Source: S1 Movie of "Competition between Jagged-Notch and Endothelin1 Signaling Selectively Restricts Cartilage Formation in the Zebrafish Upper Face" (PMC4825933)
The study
The authors ask how signalling pathways that pattern the zebrafish pharyngeal arches (Jagged-Notch, Endothelin1, Bmp) relate to cartilage formation in the larval face, using mutants, overexpression, RNA sequencing and live imaging.

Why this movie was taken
It is a live record of facial cartilage formation in an anaesthetised double-transgenic embryo; no mutation or treatment is mentioned. Green is fli1a:EGFP, which labels arch neural crest-derived cells (ectomesenchyme), blood vessels and macrophages. Magenta is sox10:DsRed, which labels neural crest cells early, differentiating chondrocytes later, and also the ear; overlap looks white. Single panel, confocal z-stack of about 125 µm, 20x objective. Imaging began at 48 hours post-fertilization (hpf) and continued for 24 h, with a stack every 10 or 12 min (which one is not stated). No clock, scale bar, axis or structure labels are visible in the two frames supplied; the vertical blue-grey stripe at the left is unexplained.

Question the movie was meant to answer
When and where do sox10:DsRed-positive chondrocytes appear in the developing face, and how does this compare between regions of the arches?

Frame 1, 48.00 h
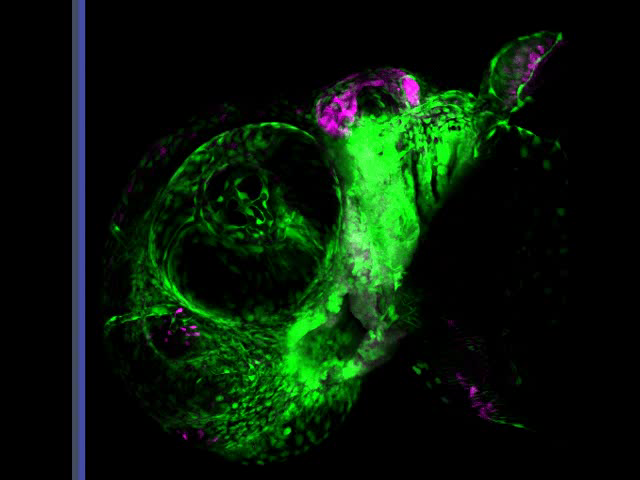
Neural crest-derived mesenchyme in the pharyngeal arches of this 48 hpf zebrafish is poised to build the larval facial skeleton. The first (mandibular) arch supplies the jaws, the second (hyoid) their supports, and the more posterior arches the gill cartilages. From other work, Endothelin1 and Bmp pattern ventral and intermediate arch cells, while Jagged-Notch acts dorsally. Cells that become cartilage condense, switch on Sox9a and collagen II, then stack into rods and plates. The movie asks when and where they reach the chondrocyte state, reported by sox10:DsRed.

At this point the arches are mostly undifferentiated: fli1a:EGFP fills a dense mass of mesenchyme from beneath the ear, behind the eye, to the mouth, and the posterior arches form narrower strips separated by dark gaps, probably pouch epithelium. Strong DsRed marks the ear rather than cartilage. Within the arches, faint double-positive patches lie partway down the first two arches and around the mouth, whereas the dorsal mesenchyme below the ear is almost purely EGFP-positive. These patches could be the earliest chondrocytes or DsRed persisting from early crest; no stacked cells are distinguishable, so later brightening must decide. Fli1a-positive vessels already surround the eye.

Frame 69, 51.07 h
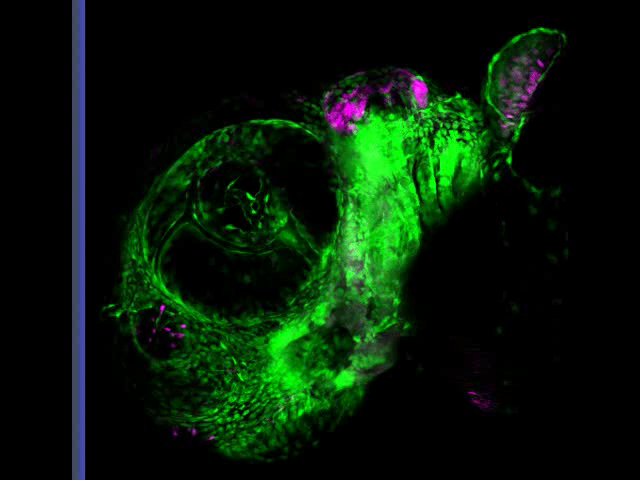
The arch mesenchyme is still mostly at the pre-cartilage stage, but it is becoming less uniform. Below the ear, the dorsal cells keep strong fli1a:EGFP. Farther ventrally, EGFP has weakened and the mass has broken into streaks and small cell outlines, as expected if cells are sorting into condensations and surrounding connective tissue, though slight head movement or uneven imaging depth could contribute.

The double-positive patch just behind the eye stays in place, and compact, cobblestone-like cells are now easier to pick out there. Its DsRed, however, falls by about a third from 48 h, and DsRed declines across the first two arches too. That fits leftover crest reporter fading better than chondrocytes switching it on. The cells may be condensing, but DsRed does not yet mark them as cartilage. Dorsal and posterior arches still show no clear DsRed.

The pectoral fin bud looks further along, and here DsRed rises, so bleaching alone is an unlikely cause of the arch decline. DsRed-positive cells fill more of the fin core in short, roughly parallel rows, probably the forming endoskeletal disc, inside a fli1a-positive rim.

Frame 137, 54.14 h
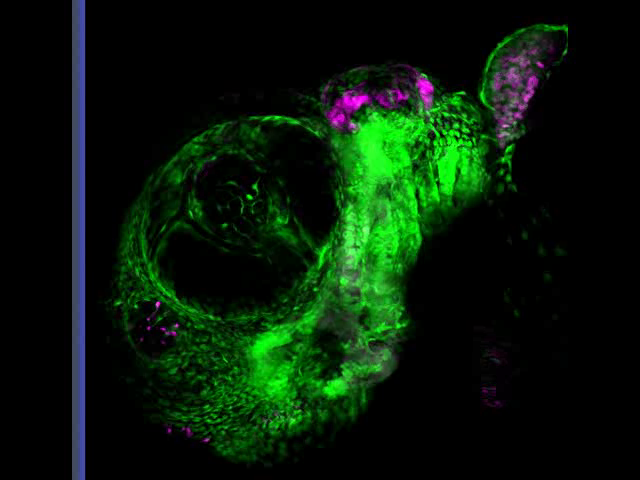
Cartilage differentiation now begins in the intermediate second arch. Just behind the compact double-positive column, a narrow streak of mesenchyme starts to gain sox10:DsRed at about 52.5 h, nearly doubles its signal over the interval and now slightly exceeds the column. Its place, between the column and the main hyoid mass, suggests the symplectic cartilage. A rise at one site while the surrounding arch stays flat argues for new reporter expression rather than leftover crest DsRed.

The cells of the column, probably the palatoquadrate of the first arch, form a more readable row with fine gaps between neighbours, consistent with a condensation tightening and ordering its cells. DsRed there does not rise, so ordering is visible without new reporter. Faint DsRed persists in the lower jaw, whereas the dorsal mesenchyme and posterior arches remain dominated by fli1a:EGFP.

The mesenchyme in front of the mouth moves forward, away from the lower jaw. It travels farther than the eye or nasal pit, which shift the same way, so head straightening or drift may explain part of this and growth of the face probably the rest.

In the fin, DsRed-positive cells now fill most of the core, supporting expansion of the endoskeletal disc.

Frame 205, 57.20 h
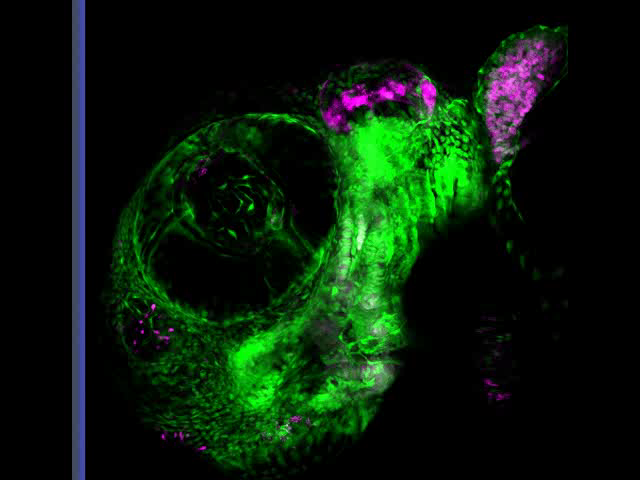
The first and second arches now turn patches of mesenchyme into ordered cartilage, and the intermediate and ventral regions lead. Just behind the established column behind the eye, the narrow double-positive streak keeps gaining DsRed and by about 55.7 h stands out as a rod. Its shape and place suggest the symplectic cartilage, though single cells are hard to resolve. Farther ventrally, second-arch cells now lie as flat, transverse discs in a row, probably the early ceratohyal, and two small DsRed-positive clusters appear beyond its end. In other zebrafish work, such stacks form as prechondrocytes flatten and intercalate, lengthening the rod.

DsRed also rises in the lower jaw, probably in Meckel's cartilage. That rise, together with the new stacks, favours new chondrocyte differentiation over leftover crest reporter. The dorsal mesenchyme below the ear and the posterior arches stay almost purely EGFP-positive, so they lag.

Thin, branched fli1a-positive processes extend near the jaw corner, probably vessels or macrophages. In the fin, DsRed rises steeply across the core, consistent with its endoskeletal disc differentiating ahead of the face.

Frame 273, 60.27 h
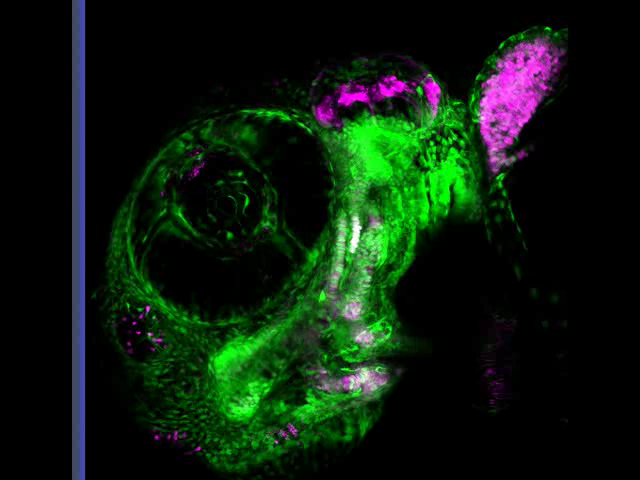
Differentiation now spreads and intensifies within the cartilages already laid out. The probable symplectic leads: its DsRed climbs steadily until the rod is the brightest double-positive structure in the arches, supporting rapid chondrocyte differentiation. Toward the ear, faint double-positive cells extend above it, perhaps the first sign of the hyosymplectic plate, but most dorsal mesenchyme is still EGFP-dominated.

In the lower jaw, probable Meckel's cells raise DsRed along much of the element. Some look DsRed-rich beside paler neighbours from about 58.2 h, but EGFP is patchy there and much of the contrast comes from it, so this does not show that cells cross the chondrocyte threshold one by one. Two compact clusters between the ceratohyal and the jaw also brighten, probably ventral hyoid elements or the ceratohyal's end. The ceratohyal and the column behind the eye keep their stacked discs but gain DsRed more slowly, so ordering and reporter onset need not be coupled.

The posterior arches still lag. In the fin, DsRed becomes nearly continuous across the disc, and a small positive spur appears at its base, possibly early girdle cartilage.

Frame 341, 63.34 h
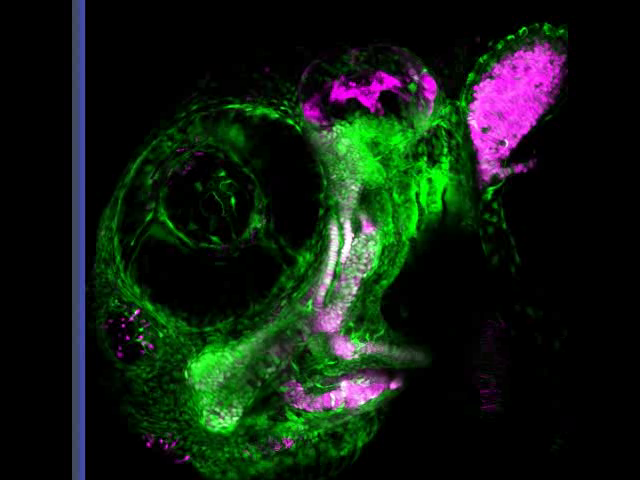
Chondrocyte differentiation now spreads to the elements that lagged. In the lower jaw, DsRed climbs along the whole of probable Meckel's, which by 63.3 h is an almost continuous double-positive rod extending farther toward the front of the mouth. The two ventral hyoid clusters also brighten, and from about 61.3 h a faint double-positive rod becomes visible running from the lower one. It leads away from the near ceratohyal, so it is probably the opposite ceratohyal, seen across the midline.

The column behind the eye now gains DsRed along its existing stack and matches the probable symplectic, so here visible stacking came before strong reporter expression. A DsRed-rich knot strengthens at the ceratohyal's dorsal end, perhaps the interhyal.

Toward the ear, packed double-positive cells now form a clear band, strengthening the case for a later-differentiating hyosymplectic plate. Cells in front of the mouth gain weak DsRed, possibly ethmoid precursors. Posterior arches remain mostly EGFP-positive, while the fin-base spur lengthens, supporting girdle cartilage.

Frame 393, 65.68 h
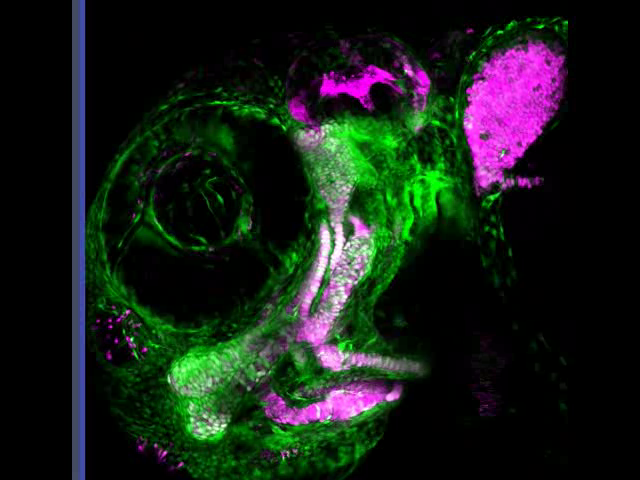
The dorsal second arch is now catching up: cells below the ear are assembling the broad, probable hyosymplectic plate. A fan of packed, cobblestone-like cells gains DsRed steadily and narrows into the symplectic rod, while a DsRed-rich rounded patch strengthens where the plate meets the front of the ear, probably the future joint with the ear capsule. A small DsRed-poor gap has become recognisable inside the fan, probably the facial nerve foramen known in this plate [PMC11919851]. EGFP-positive mesenchyme behind the plate stays DsRed-negative, so only part of the dorsal arch takes the cartilage fate, consistent with patterned restriction, though this movie does not test Notch.

The thin rod from the ventral cluster resolves into a single file of discs, as intercalating chondrocytes would produce. The front-of-mouth mesenchyme gains double-positive cells, and a weak DsRed chain links it to the column behind the eye. Both nasal pits are visible, so this oblique view includes both sides of the face. The strong lower-jaw rod is therefore probably the far half of Meckel's, perhaps overlapped by its neighbours.

The posterior arches give their first hint of differentiation: behind the ceratohyal a faint double-positive strip has emerged since about 64 to 65 h. The fin-base spur becomes visibly stacked.

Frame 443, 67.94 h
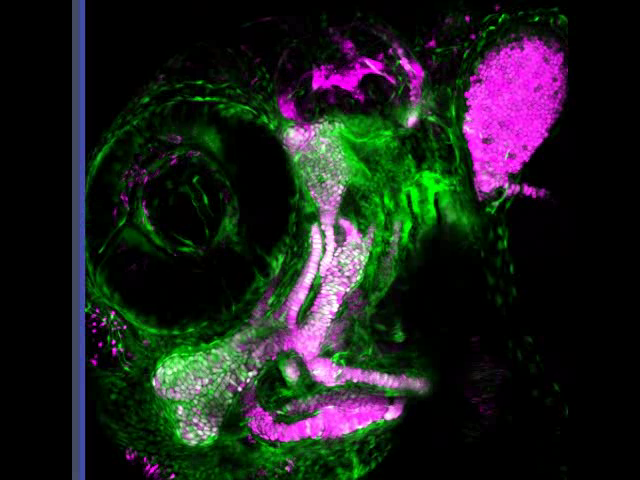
The cartilage programme now fills the front of the face and reaches the floor of the mouth. In front of the mouth, tightly packed cells steadily gain DsRed while fli1a:EGFP becomes less dominant, and their cobblestone outlines sharpen, suggesting the ethmoid plate. Late DsRed need not mean late commitment: in the study's companion embryo, a col2a1a reporter lights the corresponding region among the first, hours before DsRed. The chain toward the column behind the eye also fills in. Part of it probably belongs to the near half of Meckel's, because it meets the far half in an arch.

A small rounded cluster inside that arch, on the apparent midline, turns double-positive, probably the basihyal of the tongue skeleton.

In the posterior arches, the faint strip behind the ceratohyal strengthens, and from about 67 h a second strip becomes distinct between it and the ceratohyal. These may be the first two ceratobranchials. The one nearer the ceratohyal could have been hidden by it earlier, so their order of onset is uncertain. Most gill-arch mesenchyme remains EGFP-dominated.

The probable ceratohyal brightens further. Its ventral part shows transverse discs while its dorsal cells look cobblestone-like, which could mean later stacking there or simply a broader face turned toward the viewer. A DsRed spot strengthens at the ear's rear edge, perhaps capsule cartilage.

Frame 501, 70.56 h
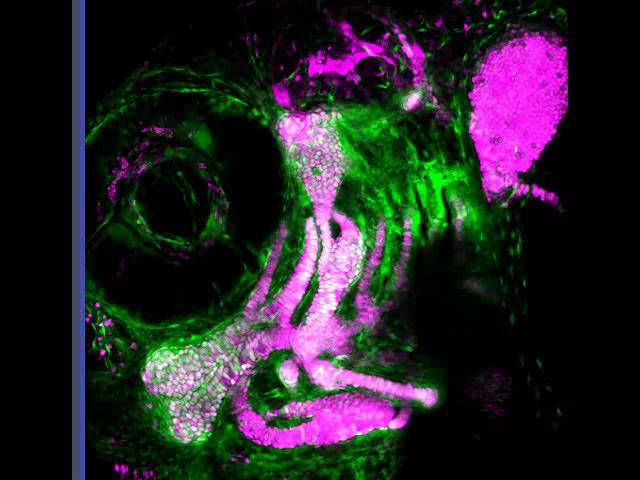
The posterior arches now enter cartilage differentiation in earnest. The two strips behind the ceratohyal become rods crossed by transverse discs, both plainly segmented by about 69.3 h. Two weaker double-positive patches appear farther back from about 68.6 h, at nearly the same time, and by about 69.9 h the hindmost is the stronger of them. This does not support a simple front-to-back sequence; the hindmost may be ceratobranchial 5 differentiating out of turn, although depth could dim its neighbour. Steady brightening with visible stacking makes drift alone an unlikely explanation for the rods themselves.

The probable hyosymplectic plate gains DsRed throughout, catching up with its rod. The small DsRed-negative gap persists inside it, probably the foramen for the facial nerve, staying open as chondrocytes differentiate around it. The mesenchyme behind the plate still stays DsRed-negative, so dorsal cartilage remains restricted.

Behind the eye, another single-file rod gains DsRed and runs into the plate in front of the mouth, possibly a trabecula joining the ethmoid. At the ear's rear edge, the DsRed-rich spot enlarges into an oval cluster, consistent with growing capsule cartilage.

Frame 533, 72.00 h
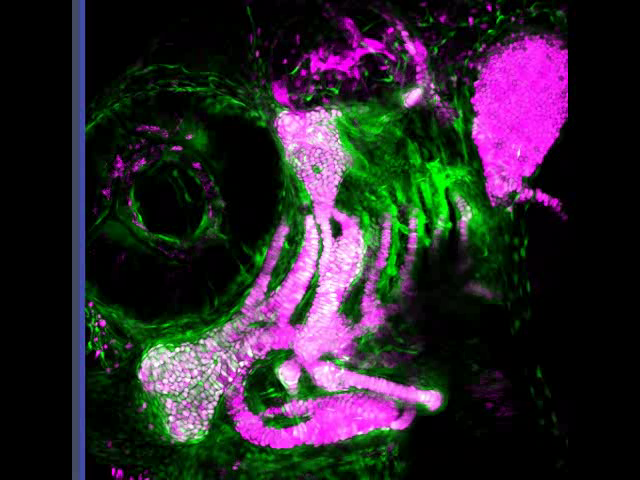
By 72 h the face is consolidating its cartilages rather than adding large new ones, and most of the remaining differentiation is in the posterior arches. The two established gill rods keep their stacked discs and stand out more clearly from the EGFP-positive mesenchyme between them. Farther back, the patch behind them gains DsRed, but the hindmost strip gains more, extends ventrally and shows stacked cells. This fits a ceratobranchial, perhaps the fifth, running ahead of its neighbour, although imaging depth could hide part of that neighbour.

The hyosymplectic plate gains DsRed modestly, mainly at its ear end, while its probable nerve foramen stays open. The front-of-mouth plate also becomes slightly richer in DsRed.

Over the 24 h, intermediate and ventral first- and second-arch cartilages led, and dorsal and posterior elements followed. The persistently DsRed-negative dorsal mesenchyme fits regional restraint of differentiation, possibly by Jagged-Notch, but only the mutants can test that.

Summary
Arch mesenchyme builds the larval face by turning selected cells into chondrocytes, which pack together, order into stacks or plates, and switch on sox10:DsRed. At 48 h the arches were almost entirely fli1a:EGFP-dominated mesenchyme, and their faint DsRed fell by 51 h, as leftover crest reporter would. From about 52.5 h a narrow streak behind the eye, probably the symplectic, gained new DsRed, beside a tightening column that is probably the palatoquadrate. Between about 55 and 63.3 h, the symplectic, ceratohyal, ventral hyoid and lower-jaw elements gained stacked cells, stronger DsRed or both. From about 63 to 68 h, cobblestone-like plates filled in below the ear (probable hyosymplectic) and in front of the mouth (possibly ethmoid). A faint gill strip appeared at about 64 to 65 h, and two gill rods were plainly segmented by about 69.3 h. By 72 h the skeleton was largely laid out. Much dorsal and posterior mesenchyme stayed DsRed-negative, so differentiation was selective as well as staggered. Element names remain provisional because the view is oblique and shows both sides of the face.

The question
The movie answers this partly, with a clear overall order. Intermediate and ventral parts of the first two arches led: the 54.14 h frame shows the early symplectic and column, and 63.34 h shows strong rods and lower-jaw cartilage while the dorsal plate is still weak. Dorsal second-arch cartilage followed by 67.94 h, and gill cartilages were established by 72.00 h. The companion movie's col2a1a reporter, in a different embryo, also rises later in the dorsal plate than in the ceratohyal and lower jaw. It lights the front-of-mouth plate among the first, however, so late DsRed there need not mean late commitment. Exact onset is uncertain because early DsRed is probably partly crest reporter, DsRed takes time to accumulate, and depth and head movement affect visibility. Without perturbation, this embryo cannot show whether Notch, Endothelin1 or Bmp sets the timing.

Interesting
1. Cell ordering and reporter strength can separate. The column behind the eye stacked before DsRed became strong, whereas the fin disc became DsRed-rich without comparable single-file stacks. Morphogenesis and differentiation may be controlled separately. Confidence is low to moderate, because DsRed lags the col2a1a reporter by hours in the companion movie. Tracking membrane-labelled cells alongside a faster sox9a or col2a1a reporter would test it.

2. The hindmost gill strip became visible at about 68.6 h, about as early as the patch in front of it, and was stronger from about 69.9 h. If it is ceratobranchial 5, which bears teeth, its differentiation may be advanced relative to its neighbour. Confidence is low to moderate, because depth could hide cartilage. Deeper imaging and timed col2a1a staining would test it.

3. A small DsRed-poor gap was recognisable inside the probable hyosymplectic plate by about 65.7 h and stayed open to 72 h. In other work the facial nerve passes through a foramen in this plate [PMC11919851]. The nerve may locally keep cells from becoming cartilage, or chondrocytes may simply grow around it. Confidence is moderate for a foramen and low for mechanism. A nerve reporter, then early nerve ablation, would distinguish these.

